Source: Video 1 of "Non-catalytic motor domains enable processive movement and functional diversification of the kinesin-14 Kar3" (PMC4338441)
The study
The authors purify full-length Kar3 motors from Saccharomyces cerevisiae, each a heterodimer of Kar3 (the catalytic subunit) with a partner, Cik1 or Vik1, whose head cannot bind ATP. They image the motors on microtubules in vitro at the single-molecule level and test what the non-catalytic partner contributes.

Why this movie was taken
It is part of the basic description of the wild-type Cik1–Kar3 motor; there are no cells in the field. Red: Cik1–Kar3 labelled with the dye TMR through a HaloTag on Kar3. Blue: taxol-stabilised microtubules made from pig tubulin, far-red labelled and fixed to the coverslip, shown in false colour. Motors were added at low nanomolar concentration; the caption does not state the nucleotide or salt concentration. Single panel, two-colour time-lapse TIRF microscopy, one frame every 3 s, 100 frames, clock printed from 0 to 297 s. Scale bar 5 µm. Microtubule polarity is not marked.

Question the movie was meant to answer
How do Cik1–Kar3 motors behave on microtubules over time, including whether they stay in place, detach or change position, and where along the microtubules are they found?

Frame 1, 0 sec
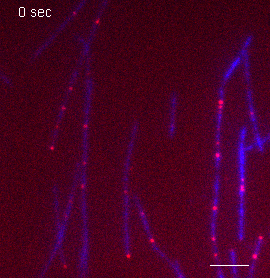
Each Cik1–Kar3 motor is a kinesin-14 with a single ATP-hydrolysing head: Kar3 supplies it, and Cik1, joined through a coiled coil, contributes a motor-like domain that cannot bind ATP. In yeast, this motor helps draw nuclei together during mating and acts on spindle microtubules; kinesin-14s generally move toward minus ends. Kinesins that walk far alone usually alternate two catalytic heads, so a motor with one must either let go after a stroke or be held on the track by something else, possibly its partner. Following single motors over time tests this, because taxol-stabilised, immobilised microtubules make a spot's displacement reflect the motor and not the track.

At the start, Cik1–Kar3 is already bound, as discrete TMR spots lying almost entirely on microtubules, with the surrounding glass nearly free of them, so attachment is to the lattice. Occupancy is sparse, and some stretches and one short microtubule carry no distinct motor. Most motors sit along the shaft, but several occupy microtubule tips. Without polarity marks, these could be plus or minus ends, reached by movement or by direct binding. Brighter spots probably contain several motors, or neighbours too close to resolve. One frame cannot distinguish stationary from moving motors.

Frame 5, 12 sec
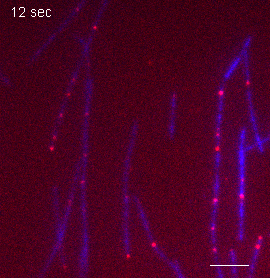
Cik1–Kar3 motors are moving processively: most glide steadily along one microtubule without letting go, covering roughly 0.5–1.5 µm in 12 s, on the order of 40–130 nm/s. Motors on the long, densely occupied microtubule all travel the same way, whereas the bright one on its thick neighbour travels oppositely. This argues against flow or stage drift and against free diffusion, suggesting that each lattice's polarity sets direction, probably toward the minus end. At about 8 nm per tubulin dimer, 1 µm spans some 120 dimers, so something must hold the motor on through many cycles; Cik1 is a candidate tether. Dimmer spots move too, though brighter ones could be teams.

Several tip-bound motors stay put while others on the same microtubule approach them, so those tips probably are minus ends where motors linger. One motor on the thick microtubule is also stationary, on the shaft. A few spots vanish (detachment or bleaching) and new ones bind mid-lattice.

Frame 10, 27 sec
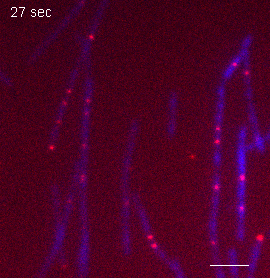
Cik1–Kar3 motors are now delivering themselves to microtubule ends and accumulating there. On the short microtubule beside the thick one, a shaft motor walks its last 1 µm by about 21 s and joins the motor waiting at the tip, leaving one focus about twice as bright. On the left microtubule with an occupied tip, four motors converge on that tip and the nearest merges with its occupant. Arrival by walking supports these being minus ends, where motors run out of track and release slowly. Tip retention is not permanent: one lone tip motor has disappeared.

Most runs continue at about 60–120 nm/s, while a motor stuck to the glass stays fixed, ruling out drift. On the thick microtubule, the bright spot proves to be at least two motors that had been advancing together: by about 15 s one stalls, and is gone by 27 s, while the other walks on. Stepping can therefore fail in one motor and not in its neighbour. A newly bound motor walks up to another stationary one, but it has not emerged beyond it, so whether arrested motors block traffic is still open. On the long microtubule a motor has stopped on the shaft since about 21 s. Some motors vanish mid-shaft, through detachment or bleaching.

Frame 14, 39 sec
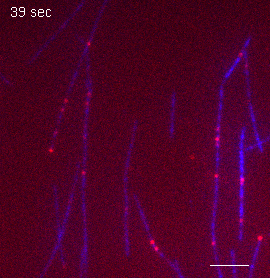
Cik1–Kar3 motors keep walking in single-direction runs, and their speeds differ even on a shared lattice. Sharper focus now separates two crossing microtubules in the left group: motors on one continue toward its occupied tip while motors on the other travel oppositely, consistent with opposite polarities. On the first, the three motors behind the tip advance about 1–1.5 µm in 12 s (roughly 80–125 nm/s). The leading one closes in without arriving, and the tip focus persists.

Elsewhere, on the curved microtubule, a neighbouring pair only creeps, the leader at about 25 nm/s and the follower at about 50 nm/s, so the gap between them narrows. Slow motors may be a less active state, hindered by lattice defects, or small clusters. On the brightest microtubule, one motor covers about 1.5 µm while the arrested focus behind it does not move. On the long one beside it, a motor stopped since about 21 s is approached by a creeping motor and, farther back, by a faster one, while another has stood still since about 24 s. Such stationary motors must be bound without productive stepping.

The glass-stuck motor has faded too, so dimming alone does not indicate detachment.

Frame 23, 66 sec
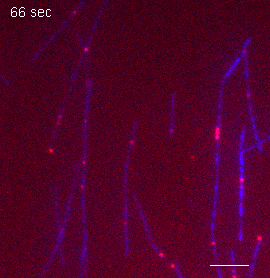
Cik1–Kar3 motors reaching a microtubule end have different fates. On the brightest microtubule, one walks its last 2 µm at about 100 nm/s, reaches the end by about 60 s and is gone by 66 s, whereas the foci at two other tips persist. End retention therefore varies: this motor probably ran off the end, though bleaching would look the same, and the persistent foci may contain several motors or more tightly held ones.

Meeting another microtubule can also stop a run. At upper left a bright motor that had walked about 4 µm since the start reaches a crossing and has stood there since about 50 s.

On the long microtubule, the creeping motor reaches the arrested one by 66 s, and a motor that bound behind them at about 57 s has nearly caught up, packing them into a shaft cluster where the first motor had stopped. An arrested motor, or whatever arrests it, apparently can hold up others. The motor following them disappears about 3 µm short.

Slow stepping isn't a fixed property: the leader of the previously creeping pair accelerates to about 70 and then 170 nm/s, doubling the gap. That suggests a reversible hindered state, perhaps at lattice defects.

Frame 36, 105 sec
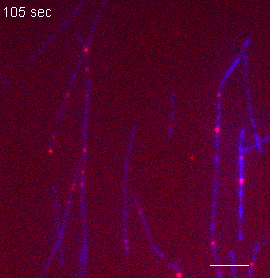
Cik1–Kar3 clusters grow by the arrival of walking motors and can also be lost abruptly. The bright focus at one tip, still intact at 75 s, is gone by 78 s. Simultaneous bleaching of several dyes is unlikely, so it probably released as a unit. By 105 s another motor on that microtubule is walking toward the vacated tip at about 110 nm/s, supporting the idea that tips are loaded by walking.

On the curved microtubule, the accelerated leader stops by 72 s and its follower merges with it by 93 s. On the long microtubule, the packed group condenses into one immobile focus at the place where the first motor stopped, while a motor newly bound ahead of it runs at about 110 nm/s. The arrest is therefore local, from an obstacle or from motor–motor contact. On the brightest microtubule a walker joins the arrested focus by about 93 s.

Elsewhere on the left, two motors creep at 40–50 nm/s while two others along the same line cover 95–115 nm/s. Tubulin signal falls abruptly near one end of that line, so two parallel microtubules may lie together there and slow and fast motors may be on different ones. One motor leaves simply by walking out of the field.

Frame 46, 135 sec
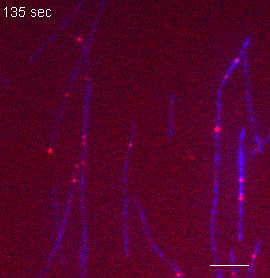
Cik1–Kar3 motors can resume walking after a long pause, and one changes microtubules as it does. At the upper-left crossing, the bright focus parked since about 50 s sits still until about 114 s while a dimmer motor closes in along the other microtubule. Around 117–120 s the bright focus sets off along that other microtubule toward its nearby end, covering about 1.5 µm by 135 s with its brightness intact; a dim remnant left at the crossing is gone by 126 s. It arrived on one lattice and left on another, so it probably held both at the crossing, which a second microtubule-binding site could allow. The newcomer may have triggered the move, or its arrival may be coincidence. On the long microtubule, a motor that had stood still since about 24 s also walks off at 111 s, at about 90 nm/s.

On the brightest microtubule, one part of the bright focus stays put and the other walks about 2 µm at roughly 70 nm/s. It is about as bright as the walker that joined at 93 s, so that walker may simply have passed, though a divided group would look the same.

The neighbouring packed focus has not moved, yet motors ahead follow the bend at about 50–150 nm/s. At the occupied left tip, the approaching motor merges by 126 s. At lower right, the motor that was heading for the vacated tip stops about 2 µm short by 117 s; another reaches the tip around 120 s and is gone by 126 s.

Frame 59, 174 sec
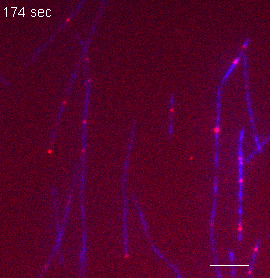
Cik1–Kar3 motors can share long runs. On the brightest microtubule, the focus that left the arrested one covers another 3.8 µm at about 100 nm/s, repeatedly resolving into two closely spaced spots, so at least two motors advance together without jamming. The arrested focus has not moved. A newcomer walks up to it and can no longer be separated from it by 165 s.

That newcomer may have changed tracks: a motor walks to the end of the adjoining microtubule by 147 s and is gone at 153 s, the same moment that one appears on the brightest lattice about 1 µm ahead. Similarly, the upper-left focus reaches its tip by about 150 s and is last seen there at 156 s, and by 162 s a motor is walking on the neighbouring microtubule about 2 µm away. Unlike the change at the crossing, these tracks do not visibly touch, so independent release and binding would look the same. On the long microtubule a bright focus lands at 153 s beside a dim walker and the two move on together.

Pauses keep reversing: a motor stopped on the shaft of the left occupied-tip microtubule since about 105 s walks on from 165 s, and the one halted at lower right moves off too. Ends still differ: one motor on the long left lattice stops at an apparent microtubule end by 162 s and stays, while the lower curved microtubule loses its focus.

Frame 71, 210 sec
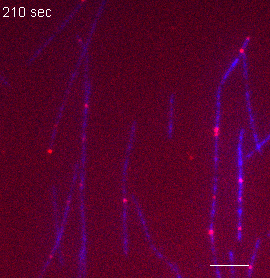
Cik1–Kar3 motors that walked together as a closely spaced group may now have left together and changed tracks. The resolved pair on the brightest microtubule reaches the end by about 192 s; at 198 s only a dim spot is left there, and in that same frame a focus as bright as the pair appears on the long microtubule about 3.5 µm away. It moves off at about 80 nm/s in that lattice's usual, opposite direction. This suggests physically linked motors rebinding after a short diffusion, but unrelated release and landing would look the same.

Arrest remains local. Two motors approach the arrested one: one becomes inseparable from it, while a motor emerges beyond, suggesting that one passed. Another walks up to the packed focus on the long lattice. A bright focus farther along stops at the microtubule crossing from about 198 s, consistent with a roadblock.

The motor retained at the long left lattice's end is gone by 180 s. At another tip, the motor held there for some 50 s is gone at 183 s, and a motor seen just behind that tip at 183 s walks onto it by 195 s and is gone by 198 s. The occupied left tip persists. Retention times therefore vary widely, from seconds to minutes.

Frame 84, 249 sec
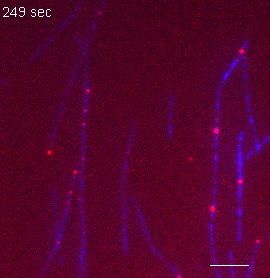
Cik1–Kar3 motors keep making long runs, and bright foci can be as mobile as single-looking spots. The focus that appeared on the long microtubule after the group vanished from its neighbour walks another 3 µm at about 77 nm/s, staying bright and compact, which favours motors moving together. A dimmer motor ahead covers about 3 µm, then disappears mid-shaft. At lower right, one motor walks 3.5 µm and reaches the microtubule end by 249 s.

Arrest stays local and lasting. The crossing focus remains fixed even after the tip motor ahead is gone by 243 s, so it wasn't simply queued; an obstacle or inactive binding is likelier. On the brightest microtubule, walkers beyond the arrested motor vanish by 237 s, some well short of the end, leaving only it. Runs can therefore end by mid-lattice detachment, or bleaching.

On the long left lattice, three motors advance in file at just 50–70 nm/s without merging.

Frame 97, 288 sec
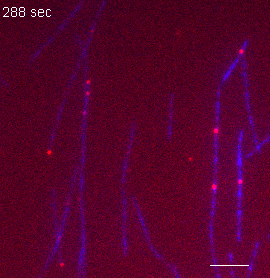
Cik1–Kar3 motors do not all hold on once the track ends. On the left microtubule that crosses the lower group, two motors walk to the same end one after the other, by about 255 and 282 s, and each is gone within 6 s. The second covers about 3.5 µm at roughly 105 nm/s. Release at the end is likelier than two equally well-timed bleaching events, yet the focus at the neighbouring occupied tip persists.

On the long left lattice, the leader of the file stops by 276 s near the end where an earlier motor lingered. The second keeps closing in at about 60 nm/s, while the third stalls well behind both, so its pause isn't queuing.

The bright focus on the long microtubule continues intact for nearly 3 µm at about 73 nm/s, while the packed, crossing and brightest-lattice foci stay fixed. Motors also still bind from solution: one appears on a short microtubule at 282 s and is gone by 288 s, when another appears near a thin microtubule's end.

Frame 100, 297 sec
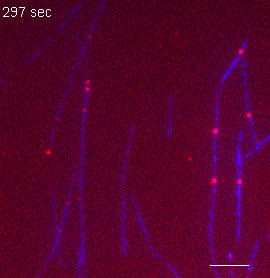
Cik1–Kar3 motors are still binding, walking and arresting side by side as the record ends, so these behaviours coexist in one population. On the long left lattice the second motor in the file closes on the stopped leader at about 60 nm/s, leaving under 1 µm between them. The third, stalled until about 291 s, then advances about 0.4 µm, so its stall was a reversible pause.

The bright focus on the long microtubule makes another 0.8 µm at about 85 nm/s. A dimmer spot resolves just ahead of it at 294 s and is inseparable by 297 s. A newcomer may have landed or part of the group may briefly have stepped ahead. At upper left, a faint motor heads at about 90 nm/s along the track leading to the persistently occupied tip.

A new motor lands at 294 s in mid-shaft on the microtubule that runs down from the occupied crossing, well away from both of its junctions, while the one near the thin microtubule's end is lost by 291 s. The packed, crossing and brightest-lattice foci remain fixed.

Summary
Cik1–Kar3, a motor with one ATP-hydrolysing head, walks processively on immobilised microtubules. At 0 s motors already dot the lattices. By 12 s most glide in one direction, which is shared by motors on the same microtubule and can be opposite on its neighbours, so lattice polarity probably sets it. Typical speeds are 40–130 nm/s. Runs often exceed 3 µm and the longest exceed 10 µm, over a thousand tubulin dimers. Something must keep the motor attached between strokes; the non-catalytic Cik1 head is a plausible tether, not tested in this movie.

From about 21 s walkers join tip-bound motors, making brighter foci. One tip stays occupied to 297 s, whereas another focus is lost at 75–78 s and two walkers vanish at the same end just after 255 and 282 s. Other motors arrest on the shaft: a focus on the brightest lattice is fixed from 0 s, a site on the long one holds a motor from about 21 s and a packed group from about 70 s, and a crossing holds one from about 198 s. Elsewhere, pauses of 60–85 s reverse (ending at 111, 120 and 165 s). One focus arrives at a crossing on one microtubule, waits about 70 s and leaves on the other (50–135 s). New motors keep binding until the end.

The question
The movie answers this partly. It clearly shows that most motors change position by sustained directional walking, while a minority stay fixed (0, 39, 135, 210 and 297 s). They occur along shafts and at ends, and walking delivers some to ends (27 and 126 s), where retention ranges from seconds to the whole record. Detachment is less certain motor by motor, but single-looking motors keep their signal for 110–270 s, so bleaching is slow and most losses within seconds of reaching an end are probably release; an individual mid-shaft loss could still be bleaching. Without polarity marks, minus-end direction is inferred. Without brightness calibration, so is the number of motors per spot.

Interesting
First, arrested motors outlast the traffic around them. The focus on the brightest lattice keeps its place for the whole record, though its brightness changes as walkers join and motors emerge beyond it (30, 93, 111–135 and 195–210 s), so its members may exchange. This could be inactive binding or a lattice defect. I am confident of the arrest, not its cause. Washing in fresh motors of another colour would test whether new ones stop at the same sites.

Second, motors can change microtubules. At the upper-left crossing the bright focus is followed from one track to the other, so that change is well supported. A hop across open glass is a guess: a walking group leaves an end by 198 s in the same frame as a similarly bright focus appears about 3.5 µm away, then walks to 297 s. Linked motors are possible. Two-colour mixtures, step-bleaching and faster imaging would test both.

Third, retention differs greatly between ends. Motor number, end structure or polarity might matter, and sticking to glass could contribute to the persistent focus. The variation is clear, its cause unknown. Polarity-marked microtubules, calibrated brightness and illumination controls would help separate these.

